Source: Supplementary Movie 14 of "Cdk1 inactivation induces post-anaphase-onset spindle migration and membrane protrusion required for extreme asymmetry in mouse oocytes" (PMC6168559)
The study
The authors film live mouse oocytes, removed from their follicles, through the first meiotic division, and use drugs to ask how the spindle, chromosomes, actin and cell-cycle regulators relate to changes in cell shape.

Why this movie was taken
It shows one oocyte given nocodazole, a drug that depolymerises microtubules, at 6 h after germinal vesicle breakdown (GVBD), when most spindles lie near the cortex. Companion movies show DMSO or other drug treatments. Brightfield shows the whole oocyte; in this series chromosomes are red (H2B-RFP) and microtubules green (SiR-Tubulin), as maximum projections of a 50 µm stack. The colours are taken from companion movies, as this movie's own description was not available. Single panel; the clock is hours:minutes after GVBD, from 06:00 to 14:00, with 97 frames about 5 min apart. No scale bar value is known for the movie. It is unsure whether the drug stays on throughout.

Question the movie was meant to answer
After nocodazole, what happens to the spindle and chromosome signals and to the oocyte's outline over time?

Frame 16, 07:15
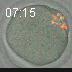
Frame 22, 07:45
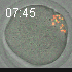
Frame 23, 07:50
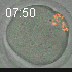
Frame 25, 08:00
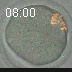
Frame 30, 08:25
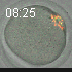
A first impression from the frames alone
Repeated dents form beside the chromosomes and travel outward with no visible spindle. Seen: from 07:05 to 09:15 a shallow notch forms again and again at nearly the same place beside the chromosomes, about every 20-30 min. It usually slides away and fades (07:05-07:15, 07:25-07:40, 07:45-08:00, 08:55-09:05). A cytokinetic furrow should stay and deepen; these do not. Known: chromatin near the mouse oocyte cortex can induce an actin cap ringed by myosin II without a spindle. Inference: the rim of such a cap may act as a local pacemaker for actomyosin (RhoA-myosin II) pulses. The background does not predict repeated, directional pulses in a nocodazole-treated oocyte that is presumably held at the checkpoint.

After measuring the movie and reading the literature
Dents travel outward from chromosomes without a spindle
In one mouse egg cell whose spindle had been removed with a drug, shallow surface dents formed repeatedly at both edges of the bulge over the chromosomes and slid away from them for about three and a half hours, then stopped travelling.

This rests on one oocyte, and its mechanism is untested: no actin, myosin or RhoA reporter was filmed, and no second nocodazole-alone movie exists.

A mouse oocyte divides by pushing a small bud around one end of its spindle. Here the spindle is gone, yet the surface over the chromosomes is not quiet. The first reader saw shallow dents beside the chromosomes that slid away and returned. They are there.

I traced the outline in every frame and plotted curvature against angle and time. From about 06:10 to 09:40, dents arise beside the chromosome-bearing shoulder and move away by roughly 5 degrees per five-minute frame, in opposite angular directions on its two flanks: r=0.63 (shuffle p=0.002) on the upper, r=0.40 (p=0.007) on the lower. Opposite motion argues against rolling or drift. Twelve of sixteen tracked dents ran clearly outward; forced inward linking gave one on the upper flank and two on the lower, where the case is weaker. Four distant stretches showed no significant direction in curvature, and after 09:30-09:45 travel ceased.

Several measurements go against the stronger reading. Intervals are irregular (10-35 minutes), with no autocorrelation peak at the claimed period and no clear synchrony of the flanks. The dents are under a pixel deep. A cruder intensity test was not significant on the lower flank (p=0.07) and flagged one distant sector. Five-minute frames could alias a faster rhythm. 'Repeated and directional' survives; 'pacemaker' does not.

Two oocytes with cortical metaphase spindles (Movies 4 and 5) and one given nocodazole plus flavopiridol with chromosomes inland (Movie 16) lack the pattern. They are imperfect controls.

The source paper partly reports it. Fig. 3c shows this oocyte, and its legend records small transient protrusions that receded in 3 of 16. The passages read mention neither travel nor recurrence. Supplementary Information (MOESM1) was not opened.

A plausible cause is known in outline from MII eggs: chromatin induces a Cdc42 cap without microtubules, and in activated eggs a myosin-ringed cap protrudes in nocodazole or forms cones. A weakly contracting cap rim would give such dents, but a shifting cap edge or passive creases remain possible. Travelling Rho and actin waves are described in frog and starfish (abstracts only).

What is left as new is narrow: in one spindle-free mouse oocyte, the reported transient protrusions have edges that repeatedly travel outward. I found no such description in a search limited to open papers. One-minute imaging of more oocytes with RhoA and myosin reporters, with and without ROCK inhibition, would decide the cause.

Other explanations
1. Moving cap edge (about 20%): chromosomes scatter and regroup, so the border might shift and carry the dent. Against: upper dents restart mostly at 53-58 deg and run to 61-68 while the chromosome centre stays near 33 deg. For: strongest activity overlaps chromosome spreading. A dent-by-dent correlation with chromosome movement was not run.
2. Passive creases as the cap weakly bulges and relaxes (about 18%), closest to the source's wording. Cap height changes slowly, with no 15-25 min cycle, but 5-min frames are coarse, so not excluded.
3. Oocyte rolling, focus drift, tracing jitter, repeated frames (about 5%): rolling would move both flanks the same angular way, but they move oppositely; curvature in far sectors and in three control outlines lacks the pattern; frame differences are uniform, without duplicates. For: sub-pixel depth and the one far sector flagged by the intensity test.
4. Abortive cytokinetic furrow (about 2%): dents travel and fade instead of deepening; no chromosome separation.
5. Drug wearing off: no spindle reassembles in 8 h, unlike washout Movie 17. Unlikely.

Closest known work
NEAREST OPENED: PMC6168559 (source; passages and Fig. 3 opened): same oocyte, transient receding protrusions in 3 of 16. Left as new: the dents recur, travel outward on both flanks, and stop travelling, in one oocyte.
PMC3179692 (passages opened): mouse MII eggs; chromosome-induced actin cap/myosin ring protrudes with nocodazole, needing Ca2+ and myosin II. Same: spindle-free, chromatin-centred shape change. Differs: activated MII; no repeated travelling dents in passages read.
PMC2746308 (passages opened): in activated MII eggs in nocodazole chromosomes induce cones; sperm-induced cones regress. Differs: egg activation and cones, not travelling dents.
PMC3690527 (passages opened): Ran-dependent Cdc42-GTP cap over chromosome clusters in nocodazole-treated MII oocytes; no waves in passages read.
PMC8448345 (passages opened): RhoA/Cdc42 forces and low-dose nocodazole in anaphase II; no cortical waves in passages returned.
PMC2938347 (passages opened): goat oocytes in demecolcine form an actin-ringed protrusion through MPF, RhoA and MAPK; no travelling dents in passages read.
NOT OPENED, abstracts only: PMC9206115 and PMC4905281, travelling Rho/F-actin waves in frog and starfish; PMC5636809, starfish surface contraction wave guided by a Cdk1 gradient.

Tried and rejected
Strict periodicity: not supported. Synchrony of the two flanks: not clear. Cap-height oscillation: only slow change. Oocyte rotation: rejected by opposite motion of the flanks. Segmentation-free check: agrees on the upper flank, not significant on the lower, and flags one far sector. Direction scan over all sectors also flagged text-corrupted sectors in Movie 14 (156 deg) and Movie 4 (128 deg); not used as evidence. Movie 17's scores come from polar body extrusion. Control movies were scanned with a score threshold, without shuffle p-values, and no synthetic dents were injected to measure sensitivity; Movie 14 is the only case in which the method found travelling dents.

